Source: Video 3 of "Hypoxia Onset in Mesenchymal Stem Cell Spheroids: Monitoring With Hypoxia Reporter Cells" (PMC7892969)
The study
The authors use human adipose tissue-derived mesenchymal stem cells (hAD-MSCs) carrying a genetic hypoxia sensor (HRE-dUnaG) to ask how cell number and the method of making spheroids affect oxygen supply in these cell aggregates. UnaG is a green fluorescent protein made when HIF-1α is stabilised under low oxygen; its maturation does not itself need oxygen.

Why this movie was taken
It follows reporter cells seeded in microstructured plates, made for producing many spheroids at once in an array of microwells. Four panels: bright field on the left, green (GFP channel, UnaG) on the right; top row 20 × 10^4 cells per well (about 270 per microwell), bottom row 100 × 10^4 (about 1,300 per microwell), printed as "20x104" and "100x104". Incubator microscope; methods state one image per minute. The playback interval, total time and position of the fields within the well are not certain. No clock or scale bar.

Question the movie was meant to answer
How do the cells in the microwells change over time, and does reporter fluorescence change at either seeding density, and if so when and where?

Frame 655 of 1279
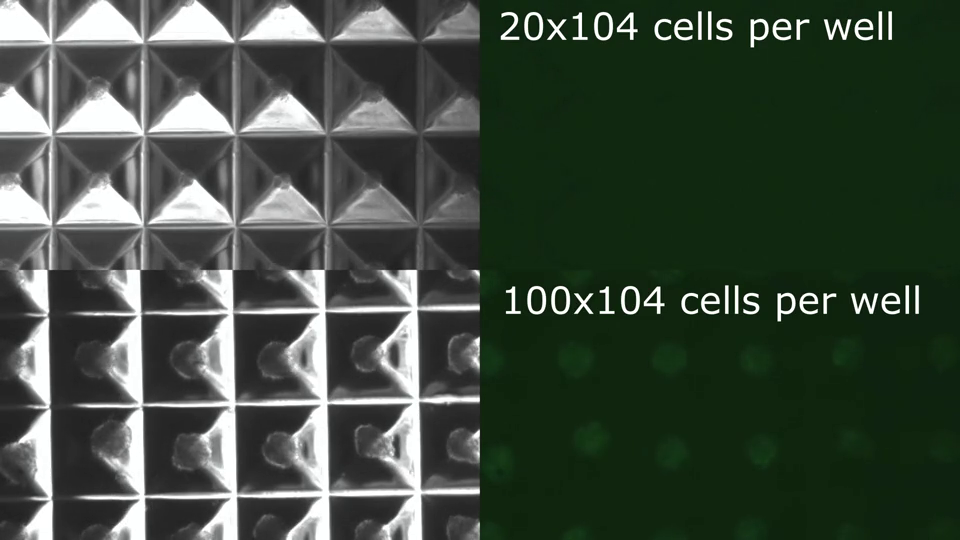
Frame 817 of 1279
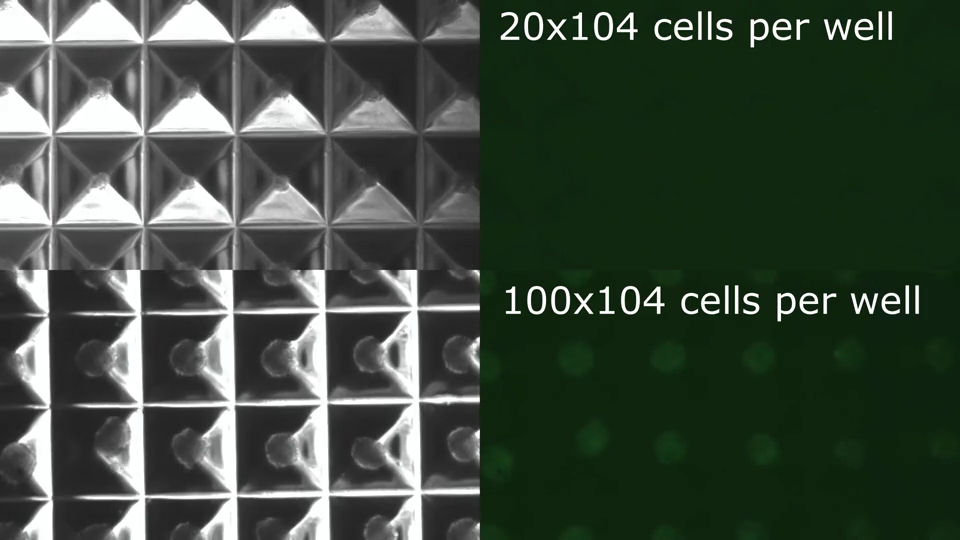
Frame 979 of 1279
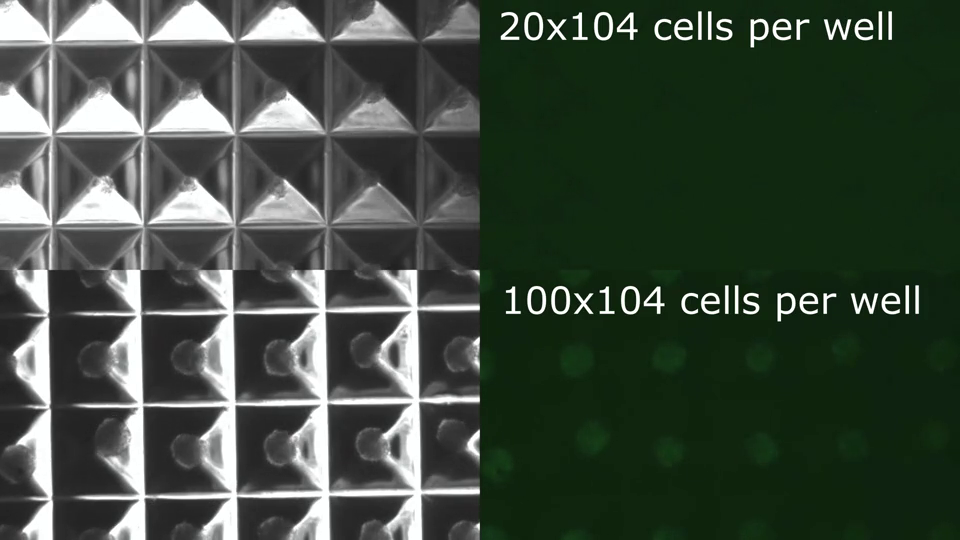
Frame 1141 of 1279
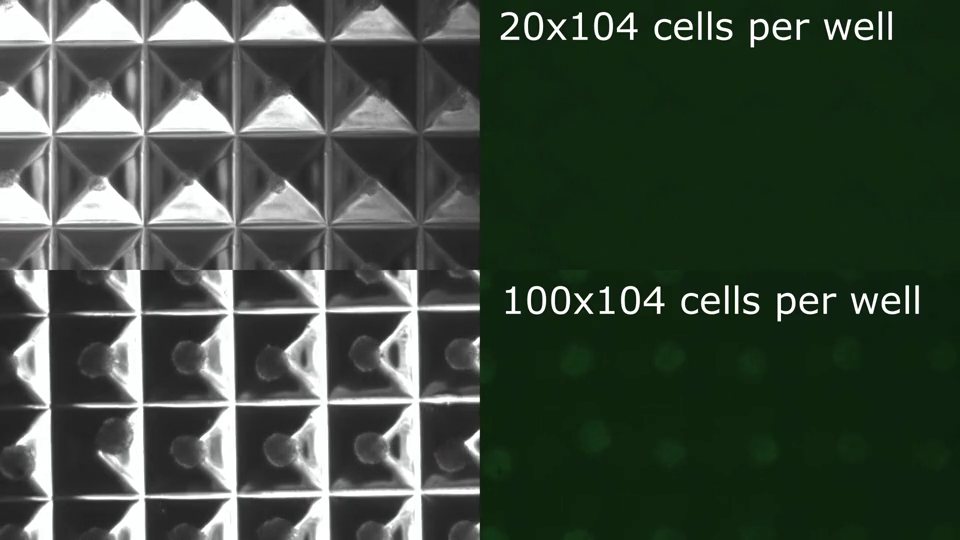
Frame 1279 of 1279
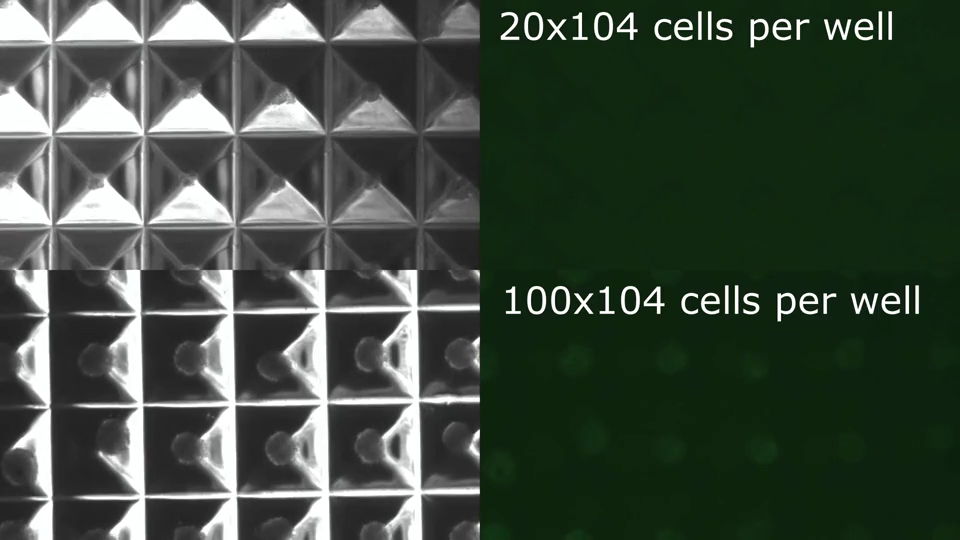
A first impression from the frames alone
The hypoxia reporter fades in step although the spheroids keep their size. UnaG peaks near frame 900 and drops by about 40% by the end, in almost every pit, including displaced and off-tip aggregates, while most diameters hold. Dispersal therefore does not explain it. Lower respiration, HIF feedback through prolyl hydroxylases, or reduced protein synthesis could all push production below turnover. Bleaching, focus drift or exhausted cofactor are alternatives: UnaG needs bilirubin to fluoresce, so cells could run short of bilirubin from the serum while the protein remains. The slight dimming of the local background means an optical share is possible.

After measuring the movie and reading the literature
Hypoxia glow fades in spheroids that stay whole
In one densely seeded well, the green low-oxygen signal of all 11 measured cell balls peaked and then fell by about a third while 10 of 11 kept their diameter within 10%, but the movie cannot say whether the low-oxygen response eased or the light-sensitive reporter simply stopped glowing.

What is missing comes first: nobody measured oxygen, HIF, UnaG protein or bilirubin over time, and the microwell experiment was filmed in one dense well. The cause of the fade is therefore untested.

The fade itself is real. Stem cells carrying a low-oxygen reporter gathered into balls and turned green. In 11 of 11 spheroids that could be followed, peak brightness then fell by 26-41% (mean 34%, or 37% after a stricter baseline correction), and the light summed over each spheroid fell by a median 42%. Ten of 11 kept their diameter within 10%; one shrank by 16%. Maxima of the smoothed curves lie at frames 811-931, though some spheroids were nearly flat from frame 630, so they fade in a shared window rather than at one moment.

The easy artefacts do not explain it. The pit walls neither move nor blur, and the fluorescent spot keeps its shape. Dispersal is out. Background also dims in both panels, by about two levels against about ten in a bright spheroid; the display's true zero is unknown, so a lamp or display share remains possible.

Steady production with steady bleaching cannot make a peak; input of new glowing reporter must drop, at a time that depends on the assumed loss rate. Cells may make less reporter, since HIF activity can be transient even under constant low oxygen. Or the protein may be present but dark: UnaG glows only with bilirubin, and light destroys it. The other movies lean slightly to the second. An often-imaged hanging-drop spheroid lost its visible green although the paper's figure shows that condition green at 24 hours, and the same size imaged every ten minutes elsewhere did not fade. Against it, two of three green hanging-drop spheroids recovered under continued imaging, and instruments and displays differ. An earlier hint that brighter spheroids fade faster did not survive a second measure and is withdrawn.

The paper's passages and microwell figures that I opened do not report the fade; the 24-hour still probably shows spheroids already past their peak. I give loss of UnaG glow about 45%, reduced reporter production about 35%, lamp or display about 10%, and the rest to death, absorption, focus or something unlisted. The nearest known result is UnaG's bilirubin photo-oxidation. What is left as new is an unexplained rise and fall in one well. Late bilirubin, or an unlit neighbouring field, would decide it.

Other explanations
1) True fall in reporter production, through HIF feedback or lower oxygen use after compaction; about 35%. For: net brightening slows before the fall; transient HIF and HRE-luciferase pulses occur under constant 1% O2 (PMC3937633); spheroids become smoother and darker as they compact. Against: those pulses were about 2-4 h and unsynchronised; after baseline subtraction, peak time does not follow onset time here (raw onset does correlate, rho 0.90, but that threshold is biased by baseline in dim spheroids). No HIF, mRNA or oxygen time course. 
2) Lamp dimming, display or codec; about 10% as main cause. For: small concurrent background fall in both panels. Against: about 2 levels of 37 versus about 10 in a bright spheroid, but the unknown display zero means proportional dimming is not strictly excluded. 
3) Focus or movement; about 2%. Against: stable grid, sharpness and radial profile. 
4) Death, lower protein synthesis, or absorption in a denser spheroid; about 5%. For: spheroids darken. Against: much of the darkening precedes frame 1000 while the fade continues; outlines stay smooth. No viability stain. 
5) Dispersal; rejected (10 of 11 diameters within 10%). The remaining 3% is left for causes not listed.

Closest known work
Nearest: PMC6959352 (opened): UnaG loses fluorescence by photo-oxidation of bilirubin, restored by fresh bilirubin. Same: UnaG fading under blue light. Differs: strong light, molecules and single cells; no hypoxia reporter or spheroids.
PMC3937633 (opened): transient HIF-1α/2α and HRE-luciferase pulses under continued 1% O2, PHD2 setting duration. Same: reporter falls though hypoxia is held. Differs: HeLa/C51 cells, not spheroids; short, unsynchronised pulses.
PMC11067257 (opened): HRE-eGFP-ODD tumour spheroids imaged hourly; signal falls when respiration is inhibited. Differs: fall is drug-induced, tumour cells, other fluorophore.
PMC7892969 (source, opened): microwell endpoints only.
What is left as new: an unreported rise, peak and fall, in 11 of 11 MSC microspheroids of one well, cause unknown. The HRE-dUnaG and 2D MSC reporter papers cited by the source did not appear in the searches and were not read, so a published decay curve for this reporter may exist.

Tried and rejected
Dispersal, focus drift, stage drift, repeated frames, saturation. Constant bleaching with constant production. My own first claim that brighter spheroids fade faster is WITHDRAWN: the late log-slope correlation (rho -0.83) is not seen in the total fractional loss (rho -0.46, p 0.15 raw; 0.25, p 0.47 baseline-subtracted). Brighter spheroids instead leave 80% of maximum later (rho 0.68-0.75, p 0.02-0.008), which a simple light-dose or feedback account does not specifically predict. Failed controls: the sparse panel has no reporter signal to bleach; Fig. 5B is a saturated overlay with the imaged field unmarked; Video 2 amplitudes come from a thresholded overlay.

